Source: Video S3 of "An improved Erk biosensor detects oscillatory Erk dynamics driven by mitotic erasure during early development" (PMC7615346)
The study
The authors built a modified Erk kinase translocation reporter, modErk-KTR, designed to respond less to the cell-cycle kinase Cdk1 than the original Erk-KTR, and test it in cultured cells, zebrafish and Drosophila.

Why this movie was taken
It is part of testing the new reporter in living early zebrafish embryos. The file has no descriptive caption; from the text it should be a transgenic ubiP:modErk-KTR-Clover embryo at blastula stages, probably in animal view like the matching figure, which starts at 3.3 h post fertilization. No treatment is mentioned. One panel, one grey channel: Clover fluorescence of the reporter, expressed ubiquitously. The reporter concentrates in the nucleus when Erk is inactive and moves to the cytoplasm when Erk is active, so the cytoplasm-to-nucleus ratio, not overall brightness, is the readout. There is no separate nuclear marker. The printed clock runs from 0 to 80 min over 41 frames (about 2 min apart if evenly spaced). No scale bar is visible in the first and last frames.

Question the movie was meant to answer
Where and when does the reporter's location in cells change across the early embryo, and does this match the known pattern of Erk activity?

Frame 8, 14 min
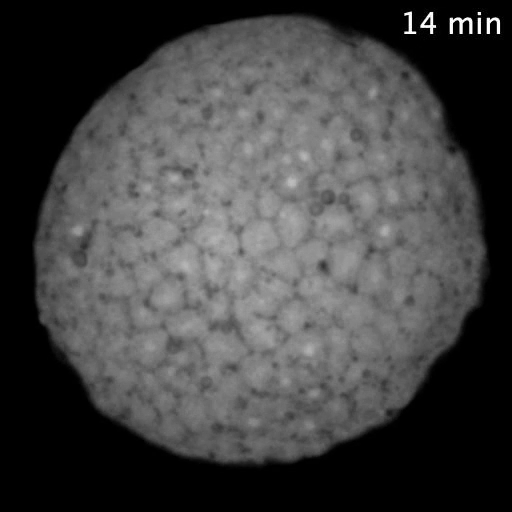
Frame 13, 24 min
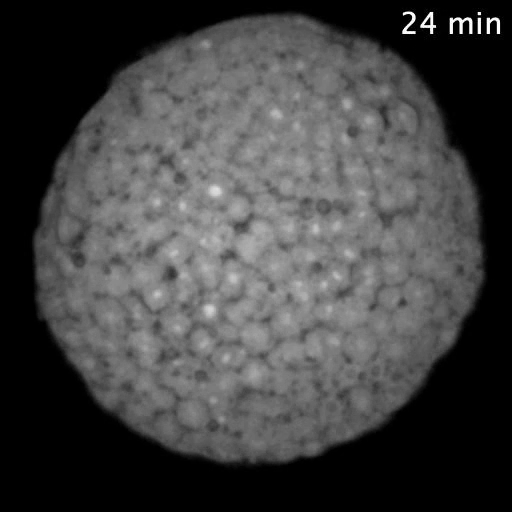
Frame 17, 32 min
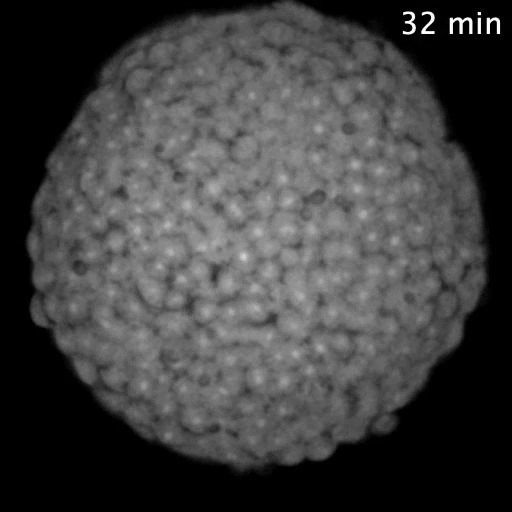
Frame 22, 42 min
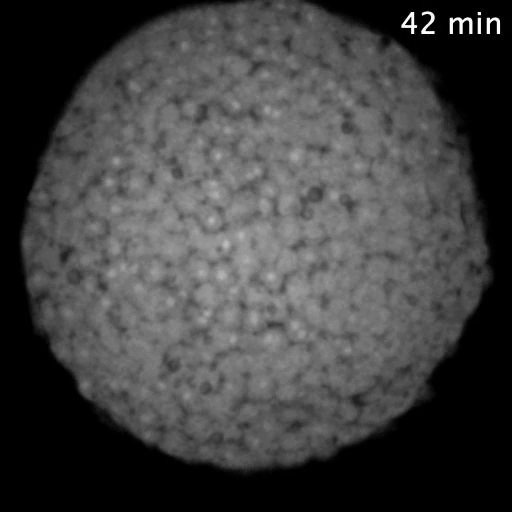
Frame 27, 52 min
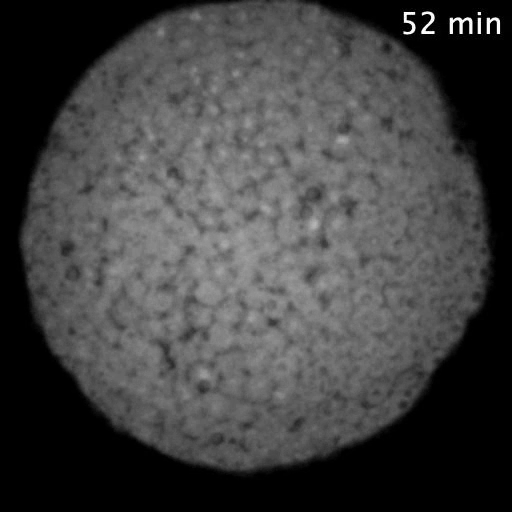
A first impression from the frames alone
Erk-like depletion is wiped out at division and rebuilt in the same sector in the next cycle. Seen in frames: rings appear at 14 to 22 min, the sector holds many bright nuclei by 32 min, and rings return in the same place from about 44 min. Inference: position is remembered outside the nucleus, for example as a standing Fgf source, while each cell's kinase output or reporter phosphorylation starts again after mitosis. Neighbours that divide out of step would then read the same ligand differently, so cell-cycle length would limit how long each cell can signal.

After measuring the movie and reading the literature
Organizer Erk signal drops at division, then returns
In one early zebrafish embryo, cells on one side of the rim show the sign of active Erk signaling, lose it around the time they divide, and the same region shows it again in the next cycle, which fits the "mitotic erasure" that the source paper itself reports.

What this movie cannot test comes first. It has no nuclear or dorsal marker and no inhibitor, and no cell was followed from mother to daughter. The pattern below is seen; its cause is taken from the source paper's experiments on other margin cells.

The reporter leaves the nucleus when Erk is active, so an active cell looks like a pale ring with a dark centre. Such cells appear along the right and lower-right rim at 14 to 20 minutes, while equally processed views of the left and top rim show none that are clear. They are then lost, one after another, between about 18 and 30 minutes. By hand, 9 of 15 dark-centred candidates lost their dark centre, and in 6 of those 9 a bright nucleus appeared at almost the same spot within four minutes. Four stayed dark and were probably gaps between cells; two were unclear. At 32 to 36 minutes bright nuclei lie slightly inland and the very edge is pale. From 42 to 44 minutes rings return in the same sector, smaller and more numerous.

The automated measures are weaker. A ring counter gave 12, 41, 21 and 72 in the sector at 0, 18, 34 and 54 minutes, but at 18 minutes it scored 43 in the top quadrant, where I see no rings. A texture measure did not recover the course. Only the second episode is sector-specific by count.

The reading is right at its core, because the source paper reports it as mitotic erasure. In tracked lateral margin cells the reporter re-enters the nucleus two to three minutes before division and leaves again 5 to 45 minutes later. P-Erk falls in prophase and is nearly absent in metaphase, so not only the reporter resets. After Mek inhibition the reporter needs 50 to 70 minutes to revert, too slow for passive decay to explain losses within minutes. That position is held by a standing Fgf source rests on correlation, and sisters can differ without it. That cycle length limits signaling is untested.

The sector is the presumptive dorsal organizer, marked active at 3.6 and 4.0 hours in Figure 4A, apparently from this embryo. The gap between those stills is not shown. It may mean two episodes rather than a persistent domain, but this is one embryo, the losses are staggered, and rounded surface cells could hide deeper rings.

The fly movie shows loss and return, the zebrafish single-cell movie loss only. Verdict: the sector-level observation holds; it is an earlier, dorsal example of the source paper's own headline.

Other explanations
1. Envelope breakdown alone mixes the reporter while Erk stays on: about 5% as sole cause. For: mixing must occur in mitosis and this movie's 2-min steps cannot order the events exactly. Against: breakdown gives even fluorescence, yet 6 of 9 lost rings were followed by a bright nucleus; P-Erk is lost at the margin.
2. Different cells or layers come into view: about 20% as a partial contributor, 5% as the whole. For: rounded pale cells cover the rim at 30-34 min, and layers cannot be separated. Against: bright nuclei appear at ring positions before that covering.
3. Some 'rings' are gaps between cells: true for about 4 of 15 candidates; does not explain pale-rimmed rings that turn bright.
4. Residual Cdk1 response: about 2%. It would give exclusion near mitosis, not loss; Cdk1 inhibition leaves the margin readout high.
5. Drift or bleaching: about 2%. Smooth brightness course; rings return in the same sector.

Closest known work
PMC7615346 (opened; the source) is the nearest: same phenomenon, reporter and animal, with tracked lineages, P-Erk and reporter mutants. What is left as new is only stage and place: the dorsal sector at about 3.6-4.0 hpf, in one embryo, untracked.
PMC8175085 (opened passages): zebrafish vessel tip cells at 24 hpf, reporter nuclear during division and then unequally regained in daughters; its authors say the loss may reflect envelope breakdown.
PMC5791662 (opened passages): Nodal, Fgf and Dusp4 at the margin, Fgf ligands first dorsal; the passages returned do not address division.
PMC10257726 (not opened): ERK pulses in mouse embryonic stem cells.

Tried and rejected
First ring counter and thresholded version: high background, only the second episode stands out. Template matching found no rings even where visible, so its zero does not count. Radial detector: false hits in the top quadrant at 18 min, 43 against 41 in the sector. Texture skewness: did not recover the ring/gap/ring course. Hand count: 9 of 15 lost, 4 stayed dark, 2 unclear. Earlier idea that the whole sector is silenced nearly at once: narrowed, because losses spread over about 12 min. Video S4 as repeat: too coarse. Literature searches found no separate report of an organizer-specific reset.

